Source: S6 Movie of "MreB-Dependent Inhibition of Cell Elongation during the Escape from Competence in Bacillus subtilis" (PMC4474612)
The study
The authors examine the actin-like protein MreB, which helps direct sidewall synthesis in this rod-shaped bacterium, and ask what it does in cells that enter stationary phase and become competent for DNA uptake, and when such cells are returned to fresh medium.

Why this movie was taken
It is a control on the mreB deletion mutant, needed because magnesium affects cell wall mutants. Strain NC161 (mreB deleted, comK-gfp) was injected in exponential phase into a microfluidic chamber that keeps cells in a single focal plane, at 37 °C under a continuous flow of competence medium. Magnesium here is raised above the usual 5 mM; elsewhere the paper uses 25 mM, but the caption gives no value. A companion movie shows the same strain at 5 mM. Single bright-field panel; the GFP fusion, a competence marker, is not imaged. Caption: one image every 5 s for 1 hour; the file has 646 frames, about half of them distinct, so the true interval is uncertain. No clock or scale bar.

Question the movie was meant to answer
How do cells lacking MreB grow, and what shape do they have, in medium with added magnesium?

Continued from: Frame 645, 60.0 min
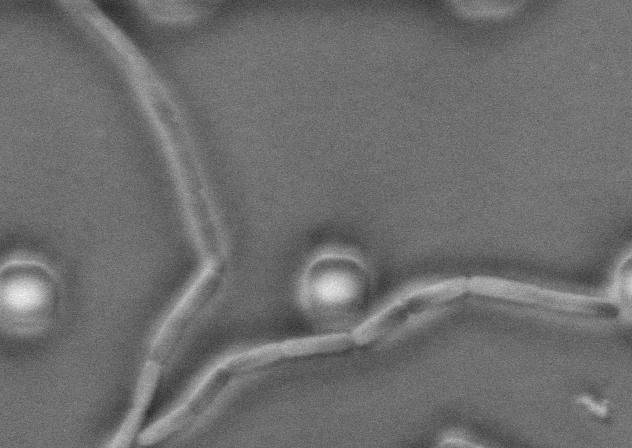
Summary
Rod growth needs turgor-stretched peptidoglycan to be inserted and cut in balance. Here the cells sustain it without MreB, presumably through Mbl, MreBH and magnesium-restrained autolysins, none of which is imaged. From 3.5 min the chain lengthens measurably. The lower arm grows almost threefold in 60 min, doubling in about 35 to 40 min if the labels hold, with no clear widening.

An existing lower septum becomes clear by 8.9 min. Very probable new septa appear in the outer lower cell (from about 27 min, established by 33.9 min) and the inner upper cell (about 49 to 51 min), with a likely one in the inner lower cell (40 to 45 min).

The main kink closes from the first minute, reopening only briefly near 8 to 9 min as the chain shifts, until the two arms probably separate at about 41 to 43 min. From about 15 min the upper tip stalls near the chamber border and the lower arm touches a pillar, without measurably slowing growth. Growth against this resistance probably folds the chains at their junctions, though flow may contribute. The upper arm moves partly in sudden slips, the largest a recoil at 46.8 min, and zigzags deepen to the end.

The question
With added magnesium, cells lacking MreB elongate steadily as slender rods and very probably divide. The first frame, 29.3, 45.1 and 60.0 min show this. No visible cell bulges or lyses, and the bends lie mainly at junctions, although the upper outer cell curves. Other work agrees: with 5 to 25 mM magnesium added, mreB mutants stay rod-shaped and do not lyse, apparently because peptidoglycan hydrolases are inhibited (PMC8782873).

The movie answers clearly for shape and continued elongation in this chain, but only partly overall. It shows one lineage, part of the upper arm leaves view, focus limits width measurement, and the rate depends on an uncertain interval. It cannot by itself show that magnesium is the cause. In the 5 mM companion most cells also grow and divide as rods, but one collapses during the movie; so few cells cannot establish a difference. A wild type is also needed. Competence and wall synthesis are not imaged.

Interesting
1. *Slow separation.* The older lower septum stays attached all hour, over about 1.5 mass doublings, while the kink probably splits only under load. Magnesium or mreB loss may limit separating autolysins, or this may be ordinary chaining. Attachment: fairly sure; cause: unknown. Test: compare wild type and mutant across magnesium levels with membrane dye, and with LytF induced.

2. *Stick and slip.* The notch bend falls by about 8° within about ten seconds near 46.8 min, too fast for growth, and smaller jumps occur near 19, 28, 35, 36 and 51.5 min. Walls probably stored elastic strain until a contact slipped. Recoil: confident; trigger: unsure. Test: image faster, stop flow, and bend single cells with controlled flow to measure stiffness with and without MreB.

3. *Slightly off-centre septa.* Several lower-arm septa lie near 42 to 47% of cell length. Division placement may be mildly biased without MreB, or tilt and indistinct poles may mislead. Low confidence. Test: measure FtsZ-GFP and membrane-stained septa in many cells, against wild type and a *min* mutant.

